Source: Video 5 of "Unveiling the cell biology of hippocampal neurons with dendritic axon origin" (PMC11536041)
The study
The authors use dissociated rat hippocampal neurons (from E18 embryos) to compare cells whose axon leaves from a dendrite (axon-carrying-dendrite, AcD, neurons) with cells classed as nonAcD, looking at development, cytoskeleton, cargo transport and the axon initial segment (AIS).

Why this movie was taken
It shows a nonAcD neuron, for comparison with AcD neurons. The culture is about 14 days in vitro, with no drug treatment described. Cells were transfected with EB3-tdTomato, which binds growing microtubule plus ends, and imaged live by spinning-disc confocal about 12 h later. Single panel, grey scale, apparently inverted so that signal is dark. Black arrowhead: AIS (identified by live anti-neurofascin labelling, apparently not displayed here); black arrow: axon; cyan arrowhead: regular somatic dendrite. Scale bar 15 µm. The printed clock runs from 00:00 to 05:00 (read as min:s) over 301 frames, about 1 s per frame; the methods state 1.3 s. Playback 30 frames/s.

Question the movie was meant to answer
How are microtubules oriented in the AIS, axon and regular dendrite of this neuron, judged from the movement of EB3 signal?

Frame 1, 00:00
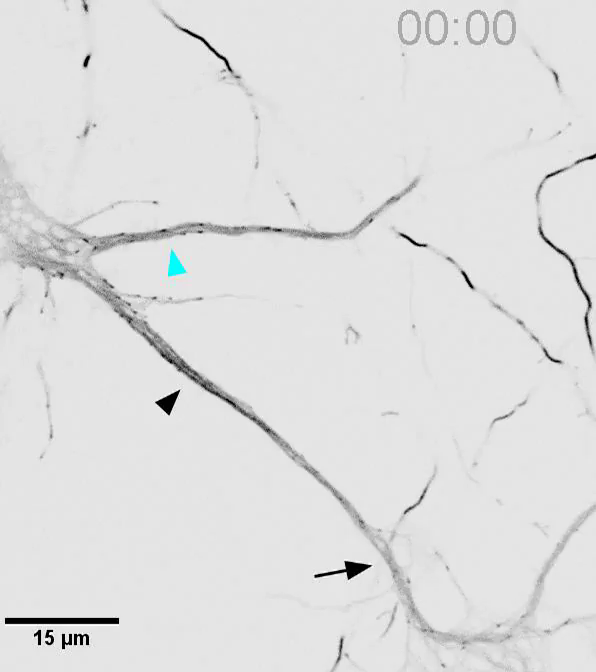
This cultured hippocampal neuron builds its axon and dendrites on microtubule tracks whose orientation helps determine which motors carry cargo in or out. EB3-tdTomato binds the stabilising cap of a growing microtubule, so each moving comet will report where a plus end is and which way it points. In other mammalian neurons, axonal microtubules point almost uniformly plus-end-out, while dendrites contain both orientations. The experiment asks whether this nonAcD cell follows that pattern.

The axon and the regular dendrite leave the soma by separate but closely spaced roots, with a notch of cell edge between them. Short, dense EB3 spots lie along the dendrite, the proximal axon and a thin side process, consistent with many microtubules polymerising at once. The AIS carries a more continuous, streaky EB3 signal than the axon further out. That probably reflects tightly bundled microtubules plus EB3 held along the lattice or by ankyrin-G, as described in other work, so single comets will be harder to separate there. In the soma, EB3 fills cytoplasm around pale, rounded spaces, probably organelles that exclude it.

One frame cannot give direction: orientation must come from how these spots move. The strongly labelled fragments nearby may be neurites of other transfected cells or this cell's own branches.

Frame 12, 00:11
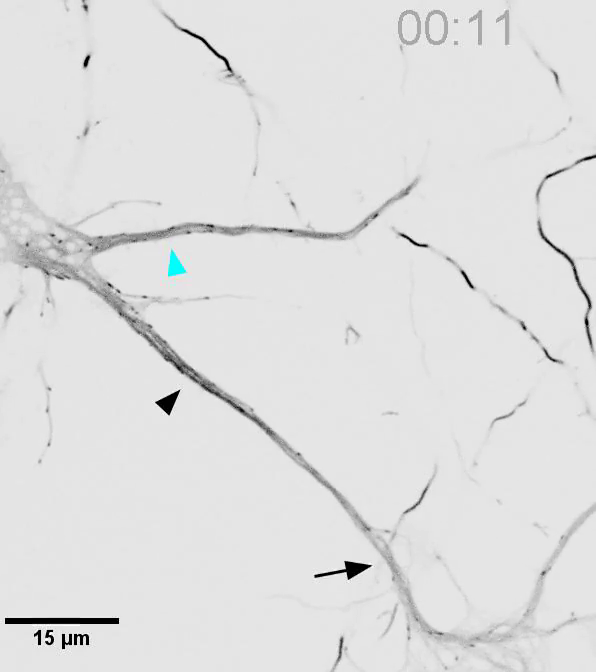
Microtubules are growing away from the soma in every compartment where a comet can be followed. In the thin side process beside the proximal AIS, the outermost EB3 spot advances by about 0.9 µm in 11 s, near 0.08 µm/s, which is slow but plausible for a polymerising plus end in a neuron. EB3 rides the growing end, so this microtubule is plus-end-out. The terminal spot in the fine process above the dendrite root moves outward by about 0.5 µm, with the same polarity.

In the regular dendrite, about ten comets shift outward, several by 1.3 to 1.6 µm, both just past the marked stretch and near the far end. No inward comet is seen in this short interval.

At the AIS, dark streaks persist in place while finer spots slide along them, the best of them about 1 µm outward. This supports a stable, bundle- or lattice-associated EB3 pool overlying dynamic ends. Just beyond the AIS and past the axon arrow, spots also move outward by more than 1 µm. One faint spot in the axon shaft well past the AIS creeps toward the soma instead; it may be a rare reversed microtubule or lie in another neurite running along the axon.

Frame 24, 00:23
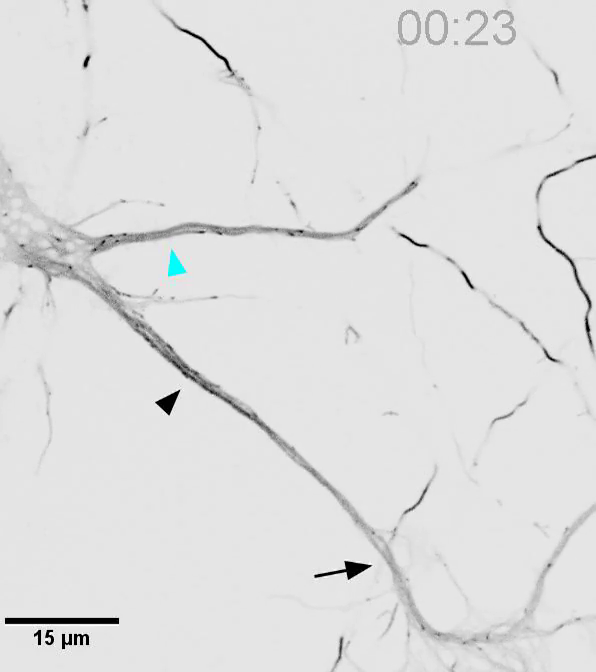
Microtubules of opposite orientation now show in the regular dendrite. Beyond its bend, one strong EB3 comet grows toward the soma by about 1.1 µm in 12 s, near 0.1 µm/s, while its neighbours there and along the rest of the shaft grow outward by 1.5 to 1.7 µm. At least one dynamic microtubule is therefore minus-end-out, as expected of the mixed arrays known in other mammalian dendrites. A second outward comet darkens close to the dendrite's far end.

In the thin side process, the outermost comet advances about another 1 µm in small steps without reversing. Nearer its base, EB3 spots spread outward, and one ends up in a short spur angled toward the dendrite, so a growing plus end has probably entered a small protrusion, perhaps steered by actin at its neck, although neither actin nor the spur's fate is visible. In the fine process above the dendrite root, the terminal spot moves outward by roughly 0.5 µm.

At the AIS, EB3 stays streaky, but spots on the streaks advance by about 1 µm, all outward where they can be followed. The faint inward spot in the distal axon shaft continues for another micrometre.

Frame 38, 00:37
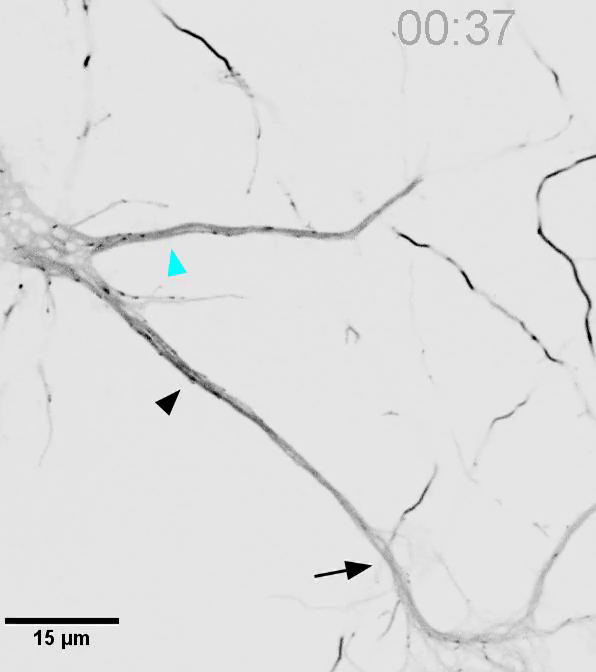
Microtubules in the regular dendrite are growing both ways, though mostly outward. Past the marked stretch an EB3 comet advances by nearly 2 µm, and spots at the root also spread outward. The inward comet from beyond the bend has rounded it and, though fainter, keeps travelling toward the soma. The dark EB3 spot at the dendrite's far end disappears, as expected if a plus end pauses, shrinks or leaves focus.

The proximal axon grows plus-end-out: a strong EB3 spot at its root moves about 1 µm away from the soma near 0.1 µm/s, with others following. Just beyond the AIS marker a comet advances almost 2 µm, so growth within the AIS is also outward, even though persistent streaks lie over it.

In the thin side process, the leading comet moves a little further out and is lost while others follow. EB3 also fades from the spur, consistent with growth there stopping, since EB3 leaves once the stabilising cap is lost; shrinkage itself is not visible.

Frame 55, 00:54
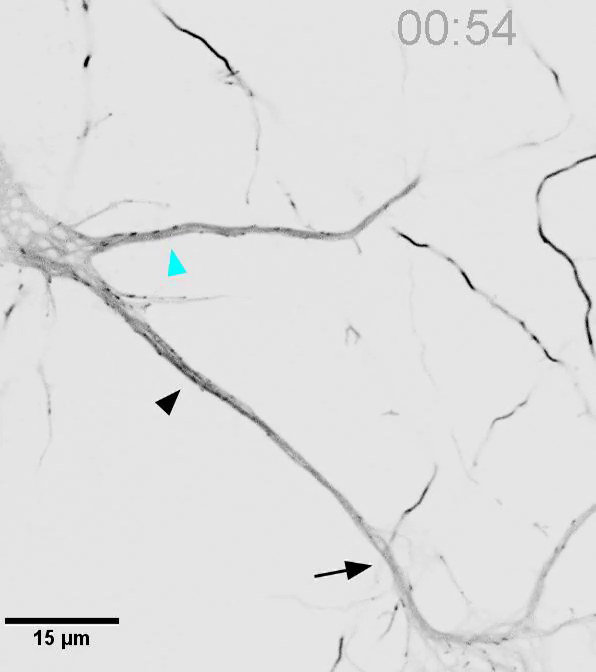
Growing microtubules are pushing into small side structures of this neuron. At the dendrite's bend, an EB3 comet leaves the shaft and runs about 2.5 µm along a short protrusion in 17 s, near 0.14 µm/s. Moving EB3 of this kind is better explained by a plus end entering than by soluble EB3 filling the protrusion. In other hippocampal neurons, EB3 at growing microtubule tips likewise enters dendritic spines transiently (PMC8875759). Actin may shape the protrusion, but it is not labelled here.

Near the AIS, what looks like a new protrusion with an EB3-rich end is a comet leaving the webbed base of the thin side process by a second, lower root. It moves outward by over 1 µm, so the process probably receives microtubules through two roots. A fresh comet also starts near its far end, and the spur is no longer visible.

In the regular dendrite, comets approaching the marked stretch move outward by about 2 µm, while the inward comet now lies on the soma side of the bend and passes an outward one. Orientation is therefore mixed, with most growth outward.

The strong spot at the axon root weakens as paler ones carry on outward, and spots near the AIS marker advance by about 1.5 µm in the same direction.

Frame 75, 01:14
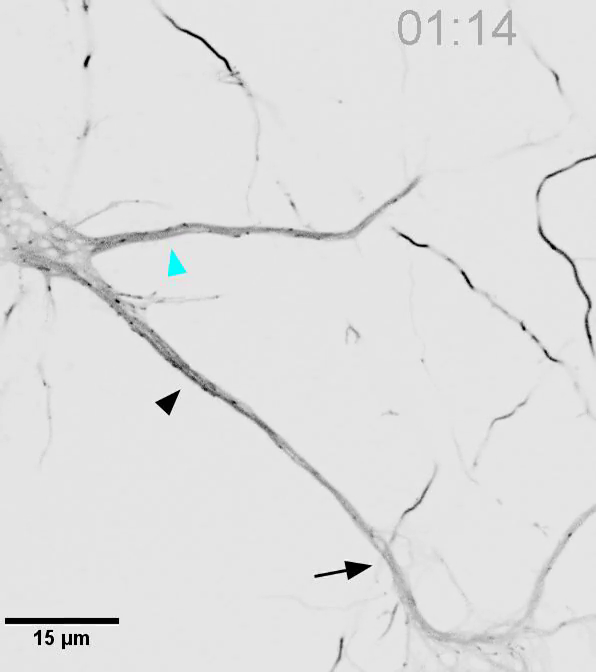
Microtubules in the thin side process have grown almost to its visible end. An EB3 comet in its outer part advances by about 1.4 µm in 20 s, near 0.07 µm/s, and slows over the last few seconds, so the tip may be limiting growth. The faint thread beyond it has shortened by about 3 µm since the start, which suggests retraction or loss of focus. The comet from the lower root follows steadily. From the upper root, another EB3 spot pushes into the spur angled toward the dendrite, so plus ends point outward in both arms. In the fine process above the dendrite root, a spot creeps outward almost 1 µm while the earlier terminal spot is lost.

The protrusion at the dendrite's bend loses its EB3 within about 10 s, as if growth there ended. Within the dendrite, comets run outward by up to 2.4 µm. The inward comet covers about 3 µm toward the soma, near 0.15 µm/s, crossing an outward one on the way. It has now been followed for about 9 µm.

At and beyond the AIS marker, several spots advance about 2 µm outward, and one further along the axon does too. This makes plus-end-out growth well supported in both the AIS and the axon.

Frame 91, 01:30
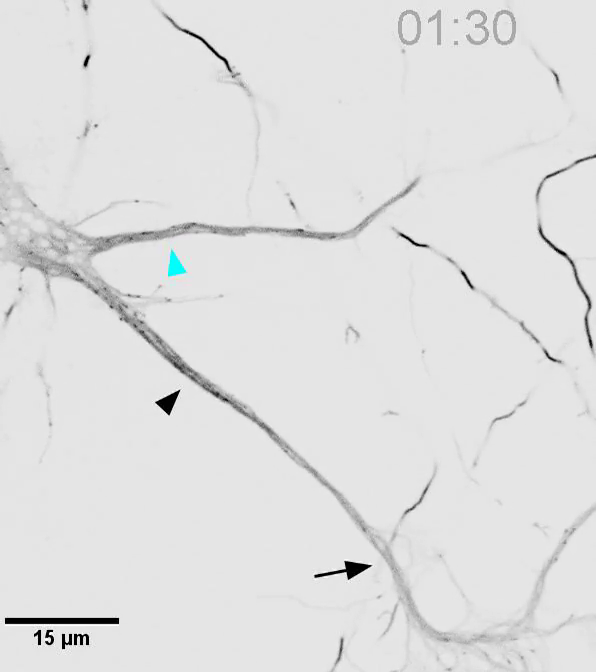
Microtubule growth is slowing where plus ends have reached the ends of thin processes. In the long side process, the leading EB3 comet gains only about 0.5 µm in 16 s, about half its earlier rate, and dims. This supports the idea that the tip limits growth, probably because the plus end meets membrane and cortical actin. The comet behind it keeps advancing by about 1 µm. In the spur toward the dendrite, EB3 advances by about 1 µm, then stays near the end and weakens. The outermost remaining spot in the fine process above the dendrite root hardly moves, so that plus end has probably paused, or the spot is a static EB3 accumulation.

In the dendrite, a spot just past the marked stretch grows outward by about 1.2 µm, and one further along by almost 2 µm. The inward comet is lost within a few seconds.

In the web between the side process and the AIS, a pair of EB3 spots moves along the edge toward the axon shaft. Within the AIS, the streaks resolve into parallel strands, as expected for bundled microtubules, and comets on them advance by 1.5 to 2 µm, all outward where they can be followed.

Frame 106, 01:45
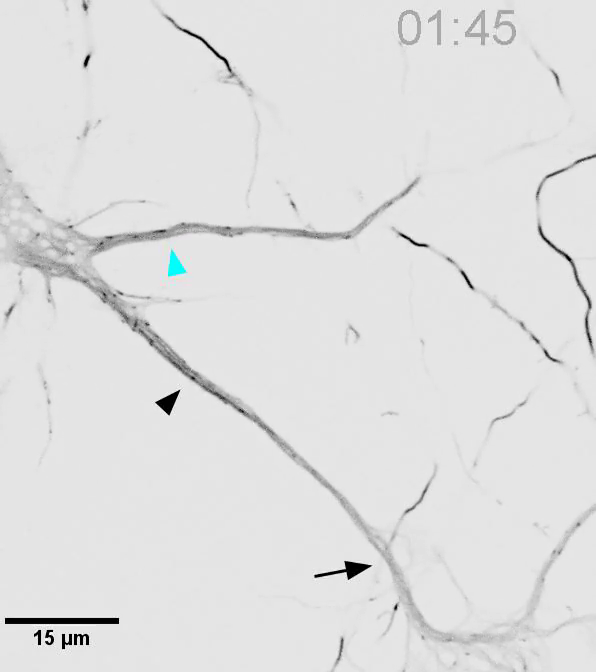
Microtubule growth at the end of the thin side process has stopped, while a second plus end follows from behind. The leading EB3 spot stays in place for a few seconds, then fades along with the outermost stretch. This fits loss of the stabilising cap after growth slowed at the tip, although the thin end may also have retracted or left focus. The following comet advances outward by about 1.2 µm, near 0.08 µm/s. EB3 also disappears from the spur toward the dendrite, after a similar stall.

The outer spot above the dendrite root creeps outward by nearly 1 µm, so it is more likely a slow plus end than the static accumulation considered earlier.

In the regular dendrite, one comet approaching the marked stretch and others beyond it shift outward by 1 to 2 µm.

At the proximal AIS, the EB3 spots that had been edging along the web now reach the axon shaft, so plus ends seem to round the corner and join the axon. Near the marker, streaks give way partly to discrete spots that advance about 1 to 1.5 µm outward.

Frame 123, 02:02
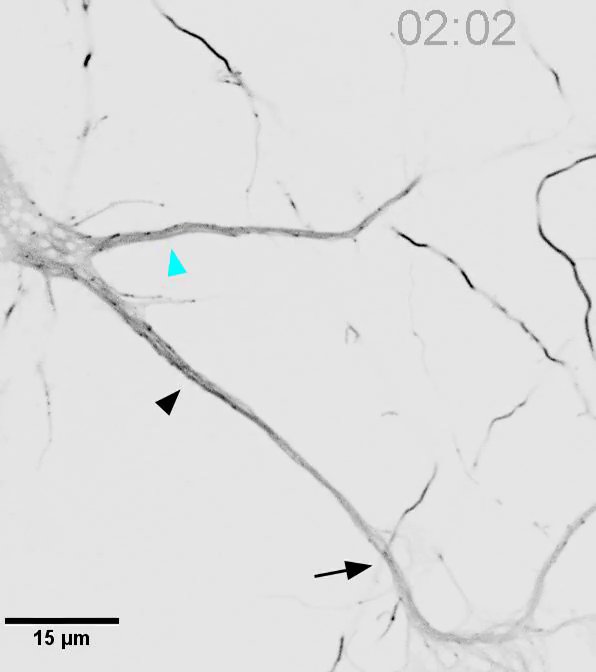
Different microtubules are taking turns at the tip of the fine process above the dendrite root. The comet that had been creeping outward gains another 1 µm and is lost, while a second appears about 1 µm ahead and grows outward by 0.7 µm. Both move outward, so the earlier spot was a plus end rather than a static accumulation.

In the thin side process, the following comet moves outward by about 2 µm, near 0.1 µm/s, but is still some 4 µm short of where the leader faded. On the parallel strand nearer the dendrite, a comet advances by 1 to 1.5 µm; the spur itself stays empty. Repeated growth after loss of EB3 is what dynamic instability would produce, although rescue cannot be told from arrival of a different microtubule.

In the regular dendrite, outward comets advance by about 2 µm on both sides of the marked stretch. A fainter comet further out travels the other way, about 2 µm toward the soma in 20 s, a second sign of mixed orientation. At the bend, EB3 noses into the base of the protrusion.

Spots at the proximal AIS continue outward along the shaft edge by 1.5 to 2 µm, over parallel streaks that remain.

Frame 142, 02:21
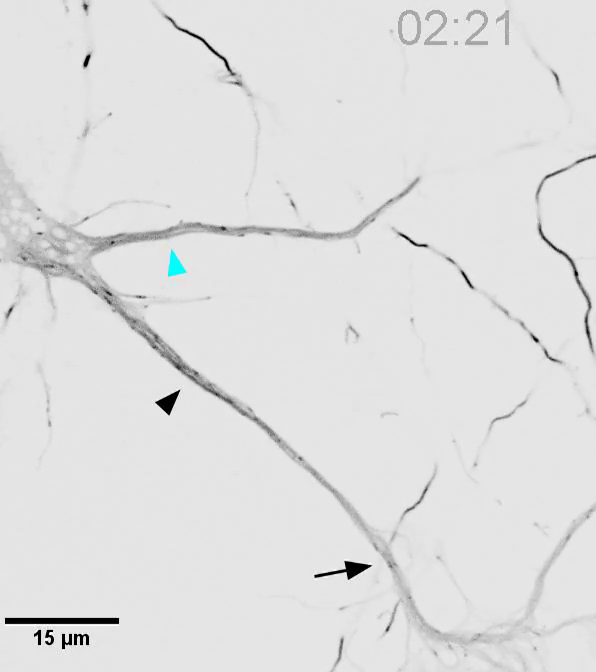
A growing microtubule re-enters the protrusion at the dendrite's bend. Its EB3 comet runs about 1.5 µm outward in little more than 10 s, then stops close to the tip, another sign that a thin, closed end limits growth.

In the thin side process, the comet that replaced the lost leader advances steadily by about 2 µm in 19 s, near 0.1 µm/s and without reversing, into the stretch the leader last occupied. That stretch has therefore been reinvaded, whether or not its membrane had retracted. On the parallel strand nearer the dendrite, the outer EB3 spot fades while a stronger pair moves outward by about 1 µm.

The microtubule at the tip of the process above the dendrite root slows to about 0.8 µm over the interval and its EB3 weakens, as if the stabilising cap is shrinking. A new comet has already started well behind it, and another enters the process from its base.

Beyond the marked stretch of dendrite, comets move outward by about 2 µm. At the axon root, spots run 2 to 3 µm away from the soma; in the AIS, comets move outward by 1 to 1.5 µm along persistent streaks, and near the axon arrow another gains 2 µm.

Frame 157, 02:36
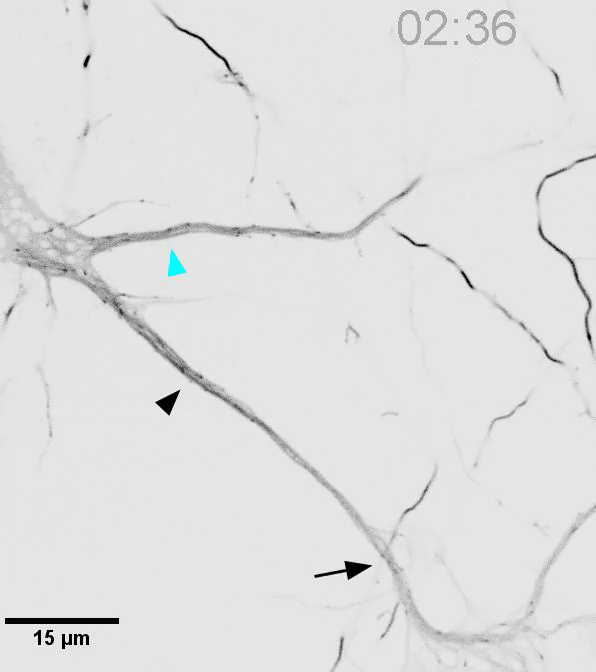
Microtubule growth at the ends of both fine processes gives way to growth from behind. In the thin side process, the comet that had reinvaded the outer stretch gains another 0.4 µm and then disappears, about 1 µm short of where the earlier leader ended. That makes a tip limit more convincing, although cap loss cannot be told from loss of focus. Near the base, a spot pair fades after moving outward by about 1 µm, and a new spot enters at the upper root. In the process above the dendrite root, the terminal spot fades while the one already growing behind it creeps outward, so the more proximal position does not mean a comet turned inward.

The regular dendrite gives one of its clearest outward comets: a strong EB3 spot beyond the marked stretch advances by almost 2 µm, near 0.12 µm/s. At the bend, EB3 lingers at the tip of the protrusion.

The AIS retains its parallel EB3 streaks, with comets advancing outward over them by about 1.5 µm. In the axon shaft well beyond the AIS, a dark spot instead moves about 1 µm toward the soma within 10 s. It lies close to where an earlier spot did the same, so an overlapping neurite remains as likely as a reversed axonal microtubule.

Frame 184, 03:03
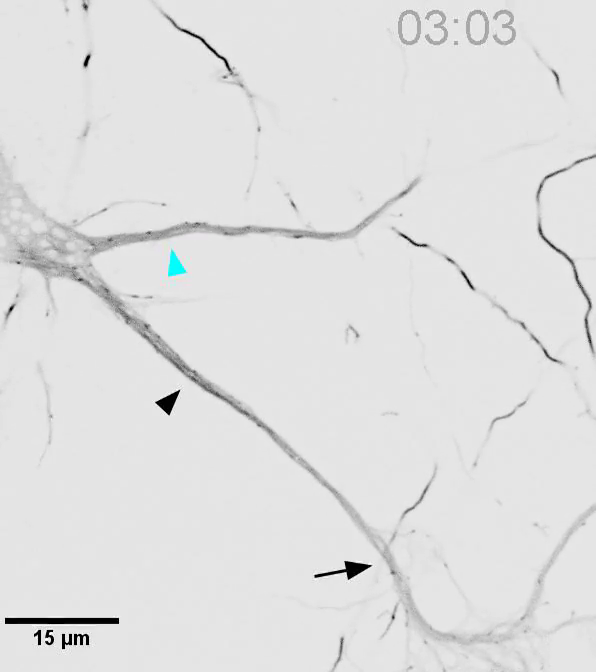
The replacement microtubule in the fine process above the dendrite root grows outward almost to the visible end, confirming that its more proximal start reflected a new round of growth, not an inward turn. Its EB3 comet covers about 3 µm in 27 s and slows near the tip. Successive plus ends have now followed this pattern, further supporting a tip limit. A second comet advances by about 2 µm from the base of the same process.

The regular dendrite shows opposite orientations again. Approaching the marked stretch, a comet grows outward near 0.1 µm/s, while further out, from about 02:50, another grows toward the soma by about 1.5 µm, near 0.12 µm/s, parting from an outward comet that leaves the same spot. The protrusion at the bend loses its EB3.

On the strand of the side process nearer the dendrite, a comet moves outward by almost 3 µm. The outer part of the process stays faint, and its visible end has drawn back by several micrometres since the start.

Comets over the AIS's parallel streaks advance by up to 2 µm, and one near the axon arrow by almost 3 µm, all outward.

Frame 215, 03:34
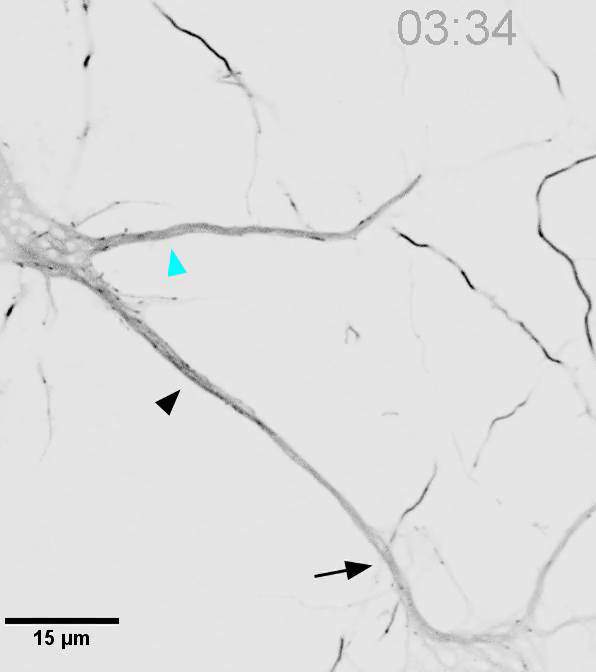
Plus ends crowd the proximal AIS while microtubules push into small protrusions beside it. Over the second half of the interval, elongated EB3 spots line the edge of the AIS root, and those that can be followed run outward by 2 to 3 µm, so many of these apparent fringes are comets travelling along the shaft. EB3-tipped protrusions also stand out at the soma edge and the dendrite root, where a comet has just left the shaft. Actin probably drives the protrusions, although a slight focus change could also sharpen them because soma spots stand out more too.

In the thin side process, the leading EB3 comet advances about 3 µm in 31 s, near 0.1 µm/s, but remains well short of where the earlier leaders faded. In the fine process above the dendrite root, the terminal spot disappears within about 10 s, and a follower creeps out to the bend and slows.

In the regular dendrite, the inward comet runs another 2 µm toward the soma before fading, so mixed orientation is secure. Most comets still grow outward, one of them by about 2.5 µm further along. Over the AIS strands, spots also shift outward by about 2 µm.

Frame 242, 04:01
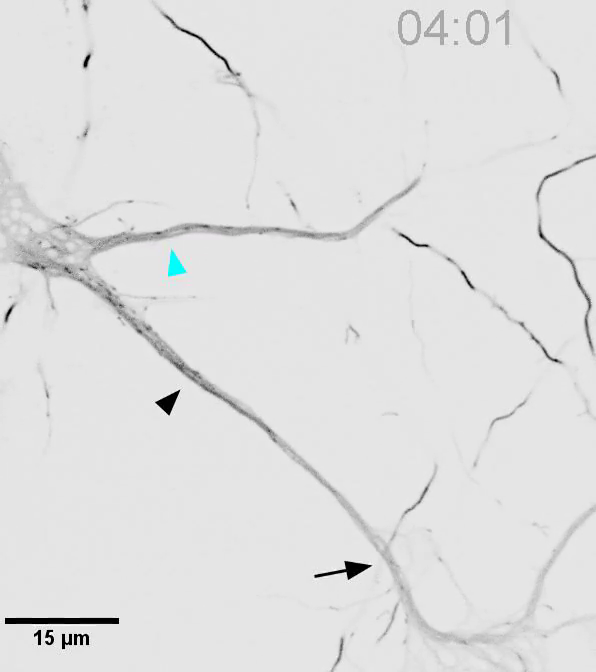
Microtubules keep growing outward in both fine processes, but neither reaches the point where earlier plus ends were lost. In the thin side process, the leading EB3 comet advances about 2.6 µm in 27 s at an even 0.1 µm/s, and a second follows almost 3 µm outward. The leader dims without slowing, so fading here need not mean growth has stopped; bleaching or a focus change could contribute. In the process above the dendrite root, the follower that had slowed at the bend continues almost 2 µm outward, so that slowdown was a pause.

The protrusion at the dendrite root is being explored by a microtubule: an EB3 spot moves about 1.5 µm along it. In the dendrite, comets grow outward by up to 3 µm, while a fainter one just beyond the marked stretch sets off toward the soma late in the interval.

The fringe on the proximal AIS thins, and discrete EB3 spots stand out in its root. They advance by up to 3 µm away from the soma, and those over the AIS streaks by about 2 µm. EB3 spots also creep outward in the thin extension beyond the dendrite's far end, so that extension carries plus-end-out microtubules too.

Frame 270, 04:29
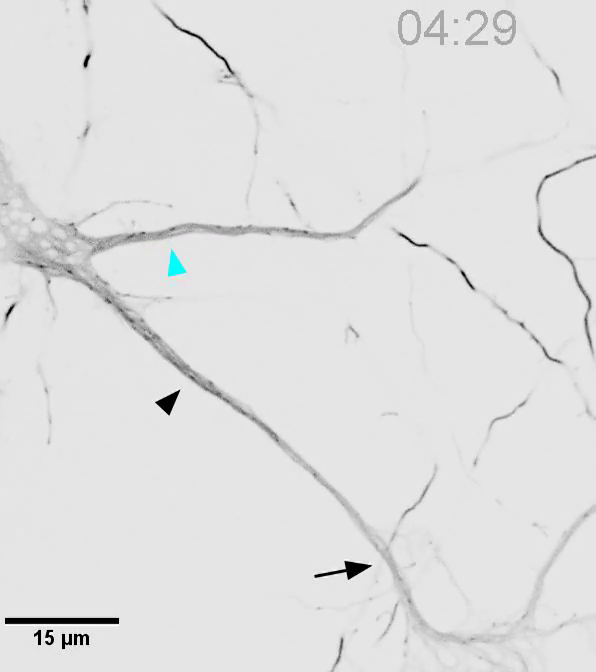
Microtubules in both fine processes keep polymerising outward, with successive plus ends renewing the array. In the process above the dendrite root, the followed comet gains about 2 µm, while a separate EB3 spot lights up near the visible end, so tip and shaft are occupied by different microtubules.

In the thin side process, the leader disappears within about 10 s, several micrometres short of where earlier leaders ended, while the follower advances roughly 2 µm. Another comet climbs in through the lower root. The outer stretch fades again, which fits cap loss, but the whole visible process is also shorter, probably through retraction or focus loss.

The inward comet in the dendrite grows toward the soma as far as the marked stretch, near 0.12 µm/s, where it meets an outward comet and becomes hard to follow. Opposite polarities therefore share the same piece of shaft. In the thin extension beyond the dendrite, a spot moves outward by more than 1 µm. EB3 leaves the protrusion at the dendrite root after reaching its tip.

The proximal AIS loses most of its side fringe, and its comets keep moving outward by 2 to 3 µm over parallel streaks. Further along the axon, one spot creeps about 2 µm toward the soma, again where earlier ones did.

